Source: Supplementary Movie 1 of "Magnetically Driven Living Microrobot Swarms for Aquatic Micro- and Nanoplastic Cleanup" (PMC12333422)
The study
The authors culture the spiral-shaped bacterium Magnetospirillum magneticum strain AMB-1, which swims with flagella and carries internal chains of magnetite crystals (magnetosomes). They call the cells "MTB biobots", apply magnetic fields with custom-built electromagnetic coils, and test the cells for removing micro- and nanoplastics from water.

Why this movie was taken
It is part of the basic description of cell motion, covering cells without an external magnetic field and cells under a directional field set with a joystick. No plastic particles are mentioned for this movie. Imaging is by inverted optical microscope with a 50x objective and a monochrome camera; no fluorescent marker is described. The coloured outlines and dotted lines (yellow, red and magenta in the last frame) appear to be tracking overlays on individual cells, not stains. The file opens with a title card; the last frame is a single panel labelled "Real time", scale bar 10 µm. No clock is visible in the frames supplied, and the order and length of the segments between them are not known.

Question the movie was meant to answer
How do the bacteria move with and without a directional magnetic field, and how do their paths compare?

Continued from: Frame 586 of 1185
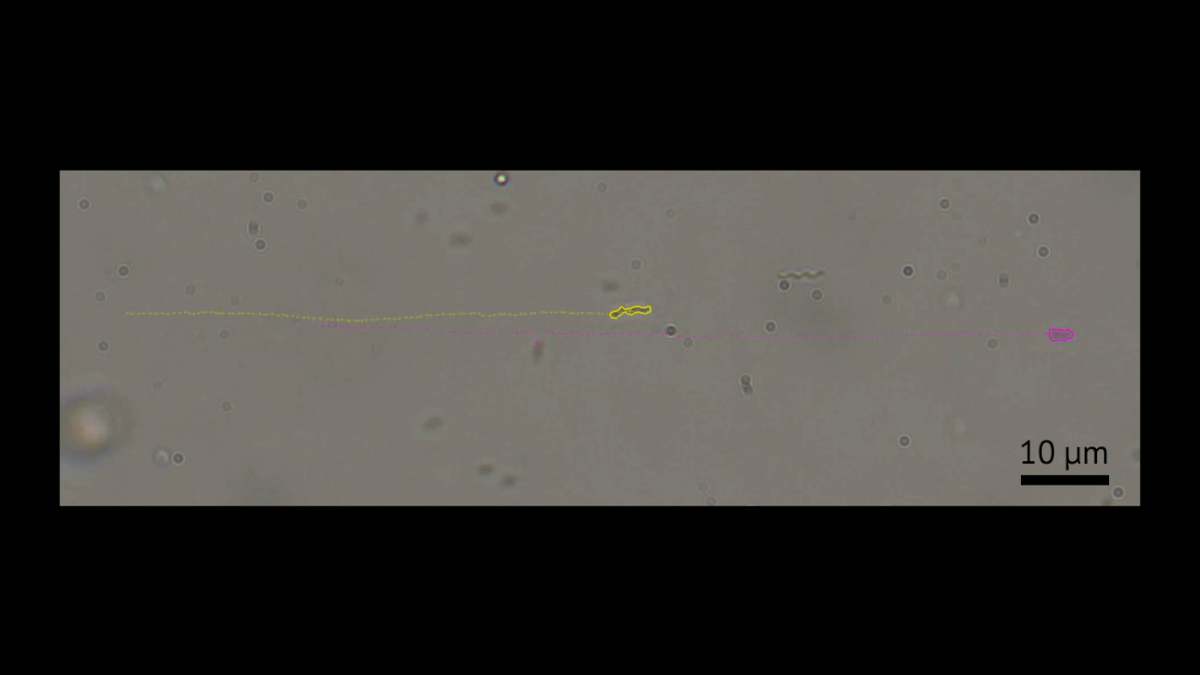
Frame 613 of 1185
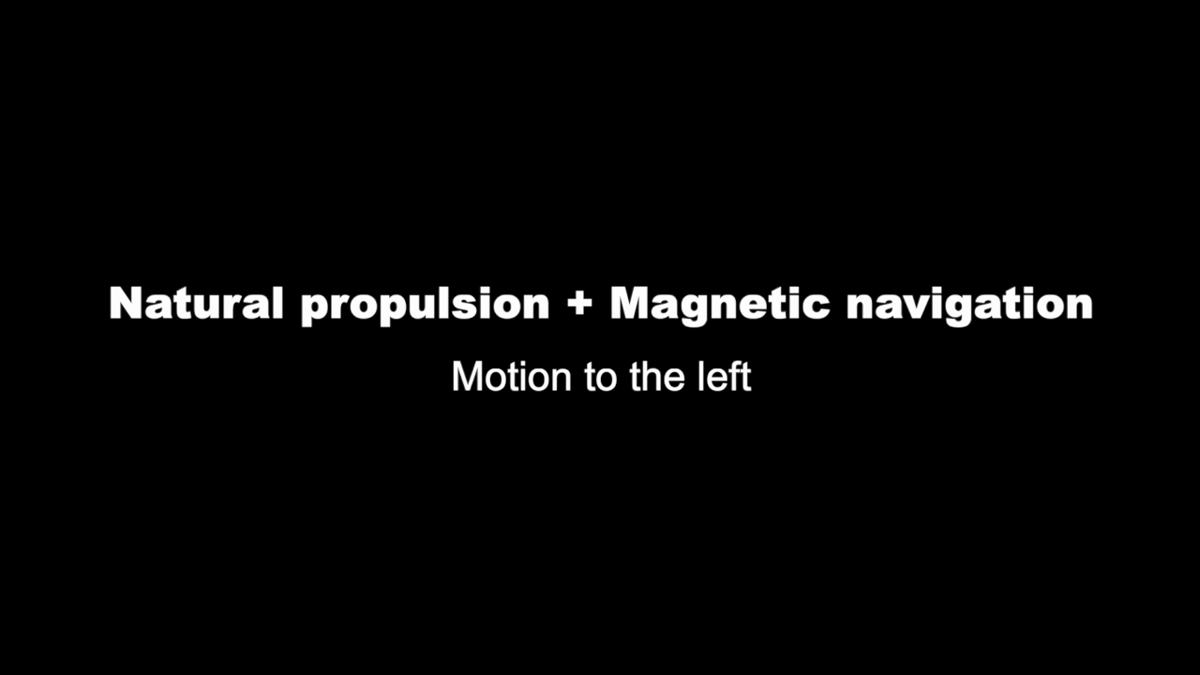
The AMB-1 cells show no further swimming or turning: the held last view of the rightward run fades out with every cell in place, and a title card announces "motion to the left". The switch of direction itself is not shown, so no cell has yet been seen responding to a turned field.

The coming clip can test whether the shared rightward heading reflected a polar bias. Reversing a field should make a free cell's magnetosome chain swing its body through about 180°, so a cell that keeps the same pole leading would make a U-turn and head left. A cell that swims either way along field lines could go left or right under either field, simply by switching its motors. Untracked cells will be the better evidence, because the authors may have outlined only those matching the title. If the clip begins with cells already aligned, it will compare headings without showing how they turned.

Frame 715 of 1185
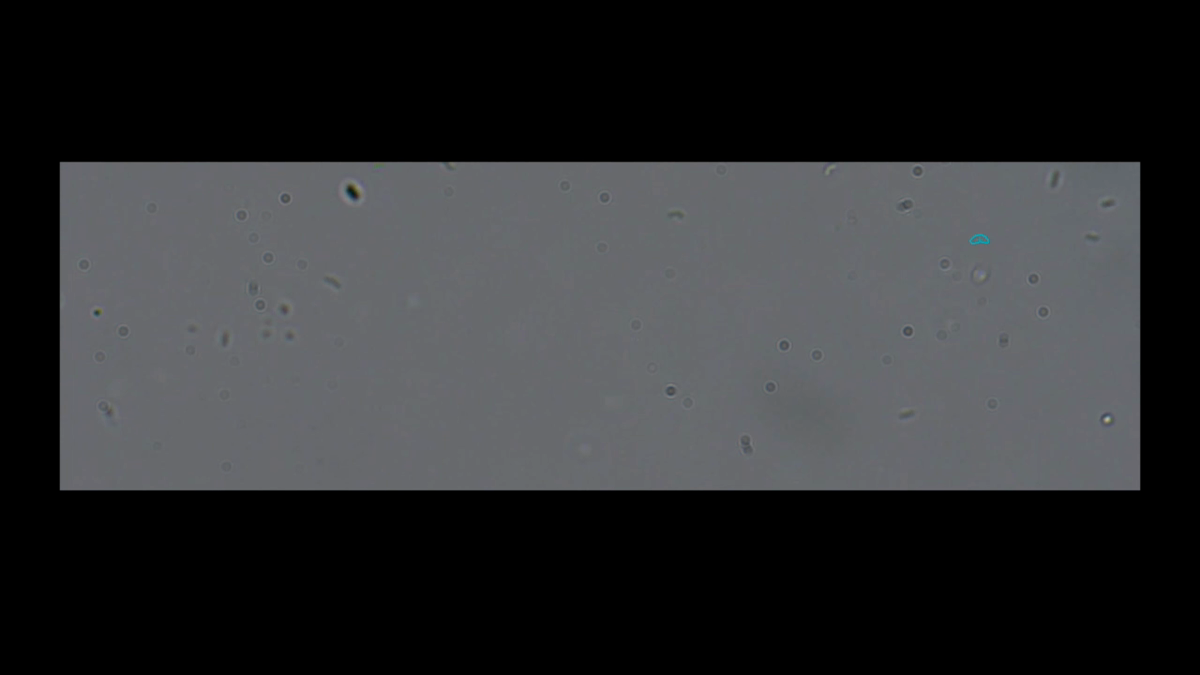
The clip opens with AMB-1 cells already aligned near the left-right axis and moving, so the turn itself is not shown. As the picture brightens, three unoutlined rods shift about 1-2 µm leftward close to the axis and a fourth moves obliquely along its own tilted body, as flagellar thrust under magnetic alignment would produce. The single outline does not move, so it says nothing yet about a tracked cell.

That outline is short and arched, perhaps 2-3 µm long. It would fit a short spiral cell showing less than one turn, unlike the 5 µm wavy swimmers of the rightward run.

Many of the small round and paired bodies form the same pattern as in the rightward clip, although large particles differ. They are therefore probably specks in the optics or camera, neither unaligned cells nor a guide to flow. A few real rods do lie obliquely or steeply, so alignment is incomplete; they may be attached, weakly magnetic or still turning. With no earlier view of these cells, a response to field reversal cannot be judged.

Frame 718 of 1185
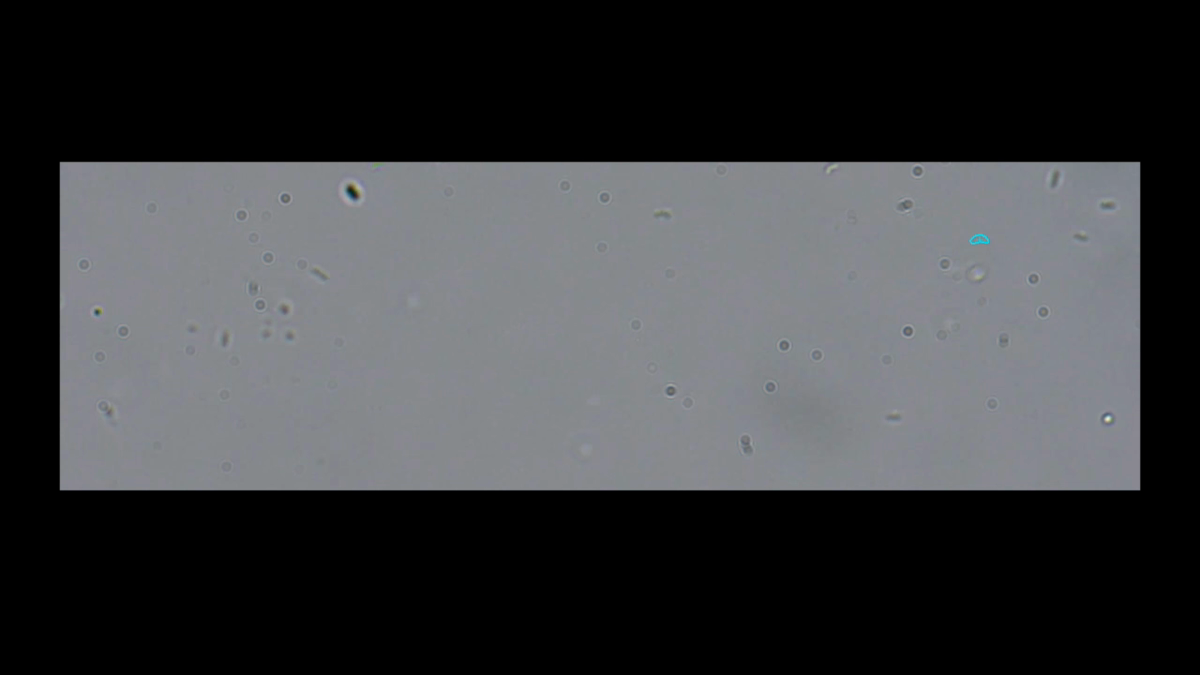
Four untracked AMB-1 cells keep swimming leftward, advancing about 1.7-2 µm near the axis, or about 3 µm for the oblique cell, in each pair of frames. That is roughly 25-30 µm/s, and about 40 for the oblique one (assuming 30 frames per second), so the motion is continuous and brief rather than a single jump. Three move nearly along the axis. The fourth moves along its own tilted body, as flagellar thrust would drive a cell not yet fully in line. Because the authors did not outline them, their shared heading is better evidence for magnetic guidance than the selected tracks, though no cell has been seen making a U-turn.

The recurring round specks stay put, but as marks in the optics they cannot exclude flow. A steeply tilted rod that neither advances nor turns is probably attached. Another rod changes its tilt toward the axis without travelling far, as magnetic torque or helical body wobble could make it do. The tracked cell's outline does not move, so its motility remains untested.

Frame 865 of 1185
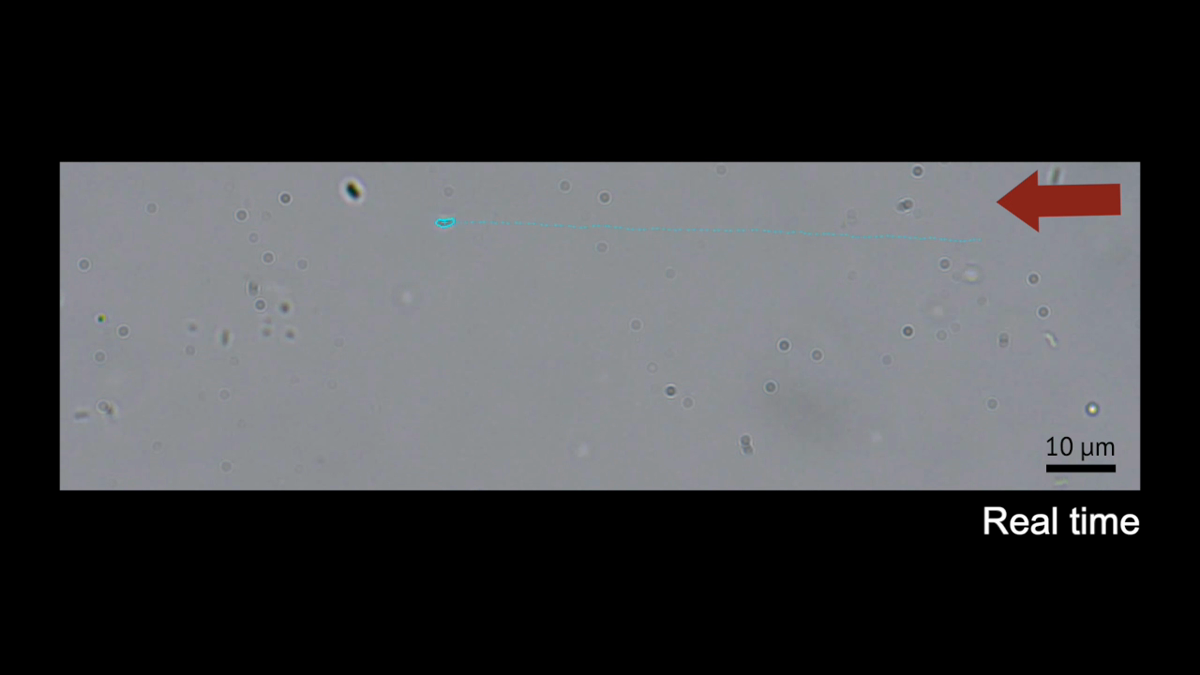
Most AMB-1 cells swim steadily left along the arrow, as expected if magnetic torque holds their heading while flagella drive them. The tracked cell covers about 77 µm, drifting sideways by under 3 µm, at about 29 µm/s once moving freely (assuming 30 frames per second). Two unoutlined cells run nearly parallel at about 32-34 µm/s.

Guidance is not uniform. Two other unoutlined cells swim rightward, against the arrow, one for about 30 µm at roughly 20 µm/s and the other for about 13 µm at roughly 15. This fits the axial magnetotaxis reported for AMB-1, which travels both ways along field lines (PMC11293504): torque sets the axis, while flagellar direction or an oppositely magnetized chain sets the sense. Two more cross at about 50° to the arrow at near 30 µm/s, one of them wavy, so they are motile but poorly aligned. Opposite headings and one bright particle drifting less than 3 µm show that flow is not carrying the cells.

The clip skips roughly 0.8 s just before the run, so the early stationary outline was probably still empty. Speeds should not be compared with the rightward run: the same optical specks appear equally large in both, yet this scale bar is about a fifth shorter.

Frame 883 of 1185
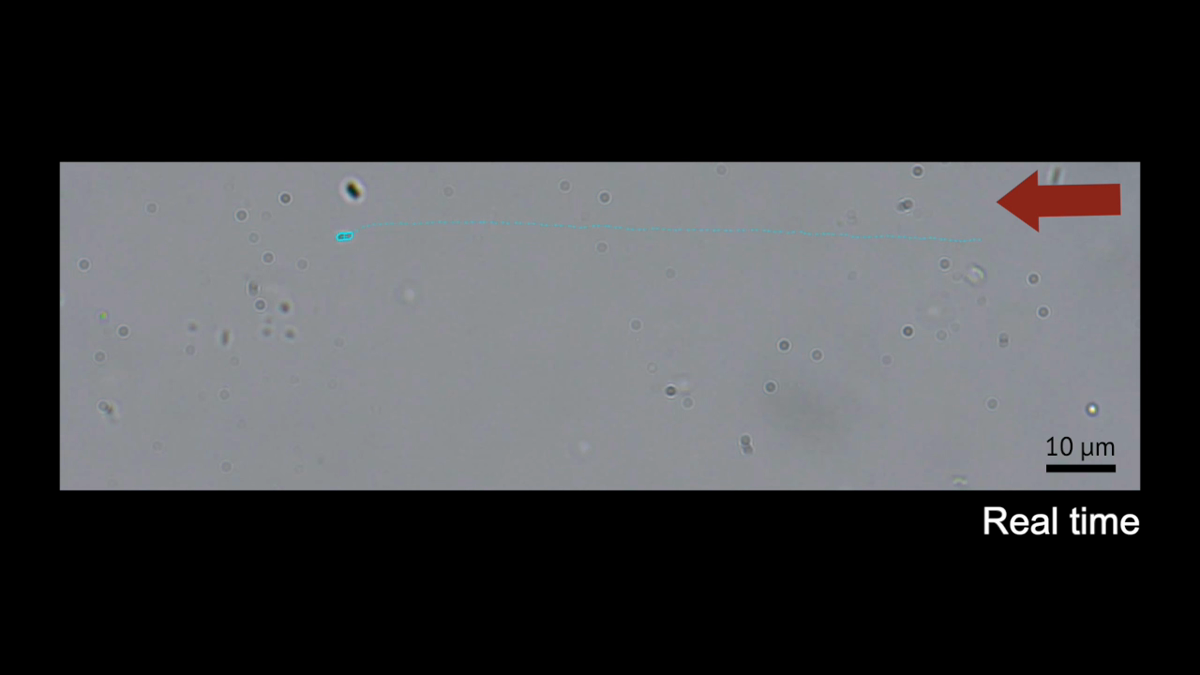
The tracked AMB-1 cell is briefly tilted off line and then lies near the arrow's axis again. Magnetic torque swinging its body back while the flagella keep pushing could do this. The body tilts by roughly 40°, slips sideways by almost 2 µm and is nearly level within about 0.1 s, still advancing about 15 µm at close to 29 µm/s. The recovery appears only at the very end of the motion, so wobble of the short helical body is an equally good explanation. The tilt's cause is also unclear: passing a few micrometres from the dense particle, motor-driven wobble and Brownian rotation are all possible. Its arched outline flips over between sampled views, suggesting body roll against the flagella, though too few views exist to measure a rate.

An unoutlined cell matches its speed and heading. The wavy cell swimming obliquely to the arrow continues leftward, about 40° off line at a similar speed, so it is imperfectly aligned rather than unresponsive. The final standstill affects every cell, so it is probably another held image.

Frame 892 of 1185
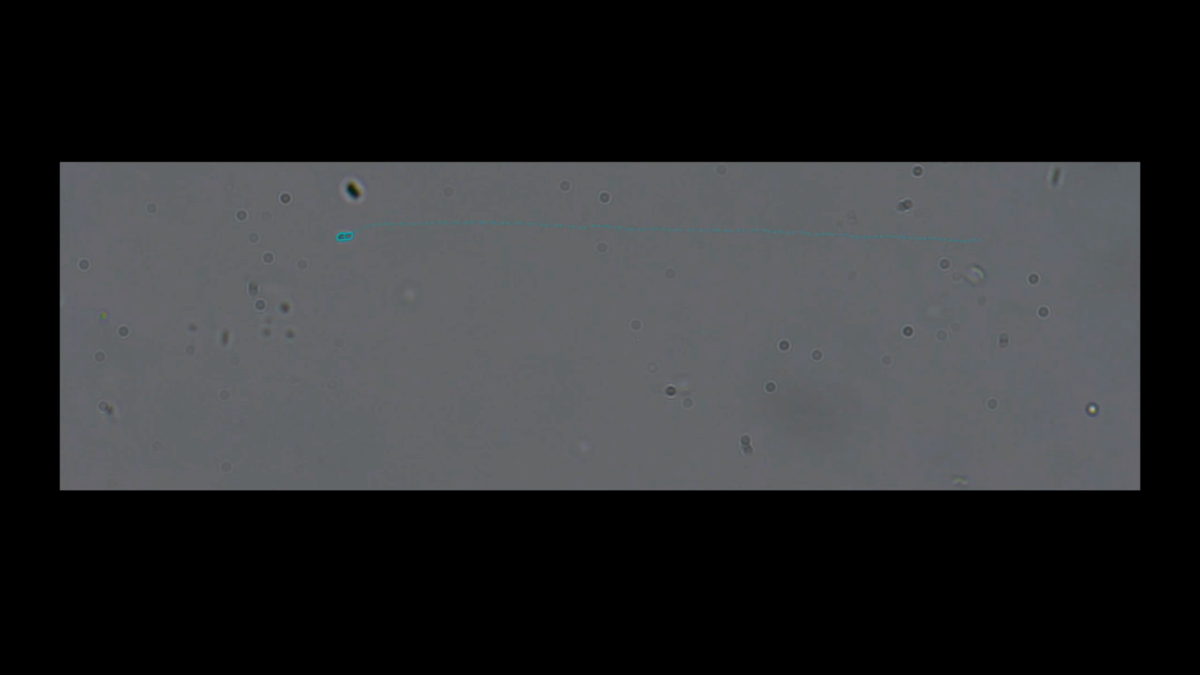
The AMB-1 cells neither swim nor turn here. The tracked cell would have covered almost 9 µm in these nine frames (assuming 30 frames per second), yet it, the untracked rods and the drifting bright particle all keep their exact places while the picture fades. This confirms the held image, so neither the stillness nor the loss of the arrow shows a response to the field being switched off.

The completed path shows how tightly heading was held: the cell travelled about 90 µm, mostly within a few degrees of the arrow, and the late sideways slip left it less than 1 µm from its starting line. By a rough estimate, Brownian rotation alone could turn a free 2 µm rod by tens of degrees in the roughly 3 s this took, so magnetic torque probably suppressed that wandering. The earlier unsteered paths are too short, at 7-16 µm, for a fully fair comparison. They bend by about 8° every 4 µm against 2-4° for tracked guided cells, though position error adds to the first figure. No cell has yet been seen turning with a reoriented field.

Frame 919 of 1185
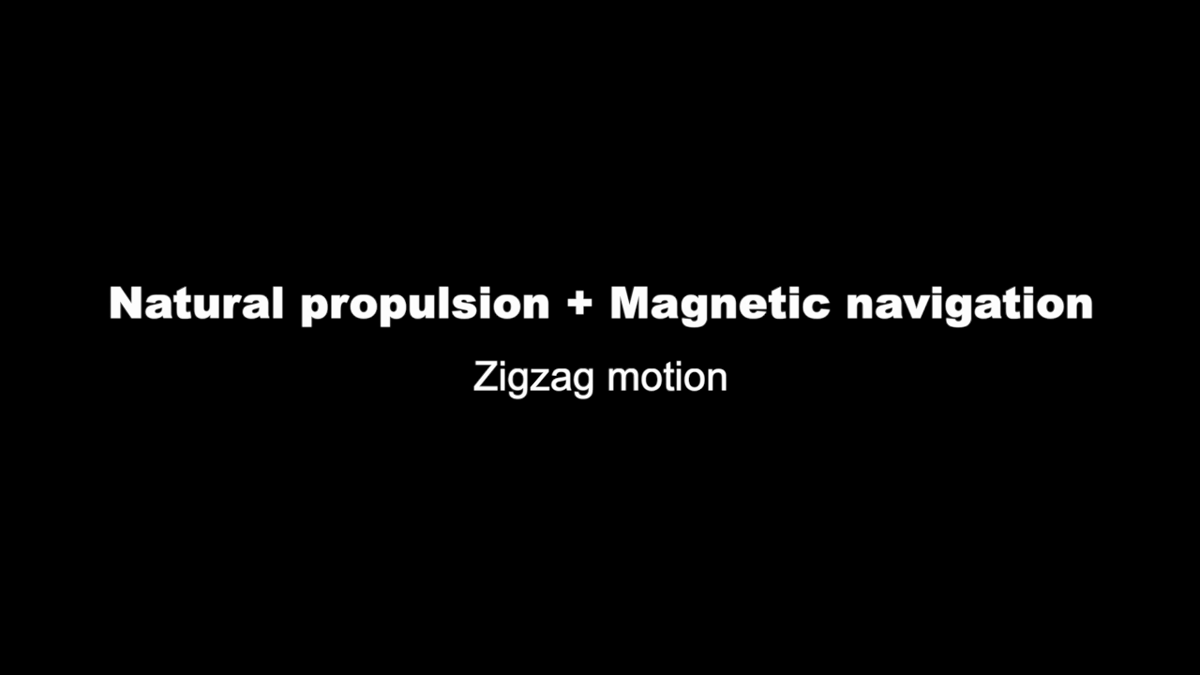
The AMB-1 cells show no further swimming or turning: the held last view of the leftward run fades out with the tracked cell in place, and a title card announces "zigzag motion".

A zigzag is the first planned test here of cells responding to a changing field direction, the step missing from both straight runs. If magnetic torque on the magnetosome chain does the steering, each corner should show the body rotating while the flagella keep pushing, with several untracked free cells turning together. A cell travelling against the field, like two in the leftward run, should trace the same corners backward. The tracked cell's possible realignment within about 0.1 s suggests fairly tight corners: at 29 µm/s a cell would travel only about 3 µm while turning, though field strength and chain size would change this. A motor reversal would instead send a cell back along its own line without rotating its body. Attached or non-magnetic bodies should ignore the field changes.

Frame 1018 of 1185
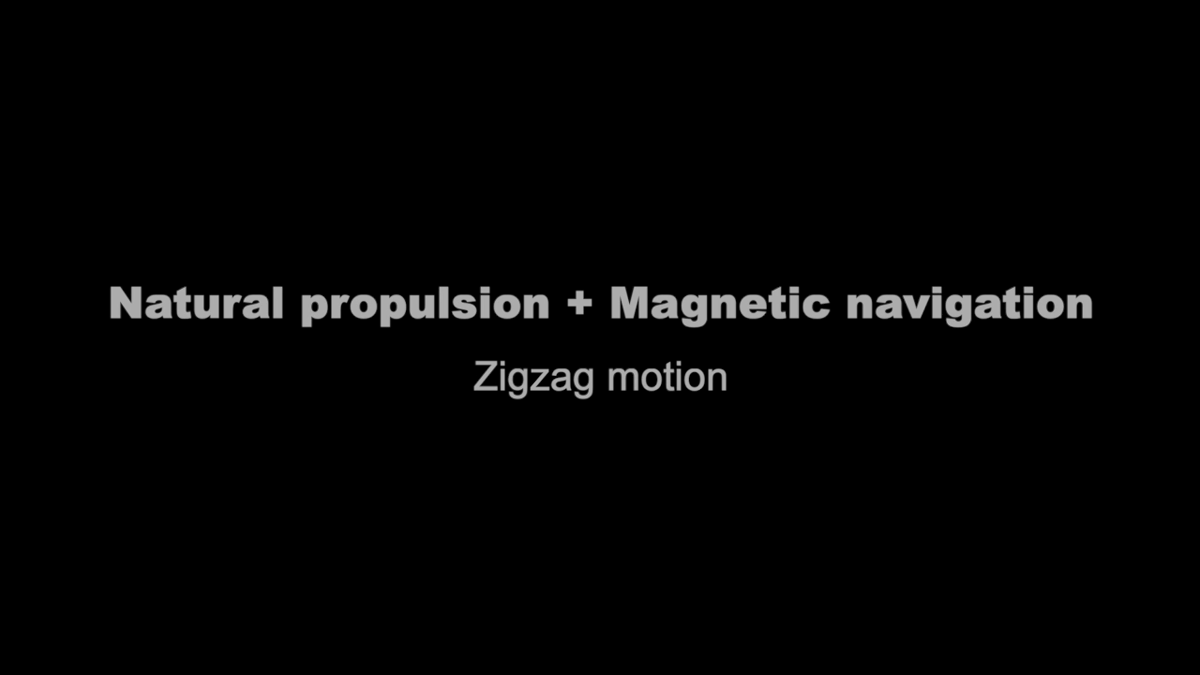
The AMB-1 cells stay out of view while the zigzag title card is held and starts to fade, so this interval shows nothing about their swimming or their response to a turning field.

When they appear, the corners could also reveal differences between cells. A cell should turn at a rate set by magnetic torque, which grows with its magnetosome chain and the field, against viscous drag, which rises steeply with body length. The 5 µm wavy cells might therefore turn more slowly than the 2 µm cells unless they carry proportionally stronger chains, and faster swimmers should cut wider corners. The earlier 0.1 s realignment is only a loose guide, since body wobble could have contributed to it and it began from only about 40° off line.

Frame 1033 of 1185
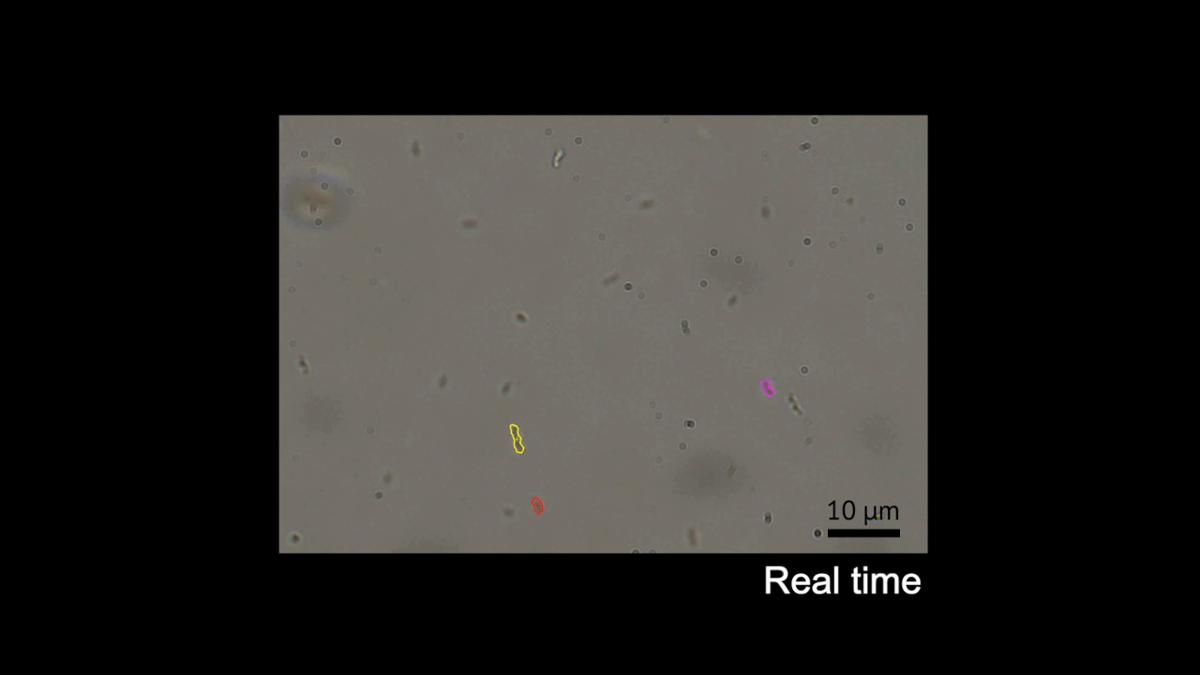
The zigzag clip opens with several AMB-1 cells already swimming along one shared oblique heading, as expected if magnetic torque points their magnetosome chains the same way while flagella push. A long cell, about 4 µm, moves roughly 7 µm along its own axis and reaches the place where its outline waits, at about 20 µm/s (assuming 30 frames per second). Two shorter cells, each a little over 2 µm, likewise enter their outlines on nearly parallel paths. As in the leftward run, the outlines were empty at first, so their stillness is not stalled swimming.

At least one unoutlined cell drifts the same way more slowly, near 10 µm/s. The round specks recur from the earlier clips and so say nothing about flow, but two wavy cells keep their places, which argues against it. The wavy cell beside one tracked cell lies parallel to it yet hardly moves, so it may be attached or have inactive motors; the other points differently. No arrow marks the field and no corner has occurred, so steering is still untested.

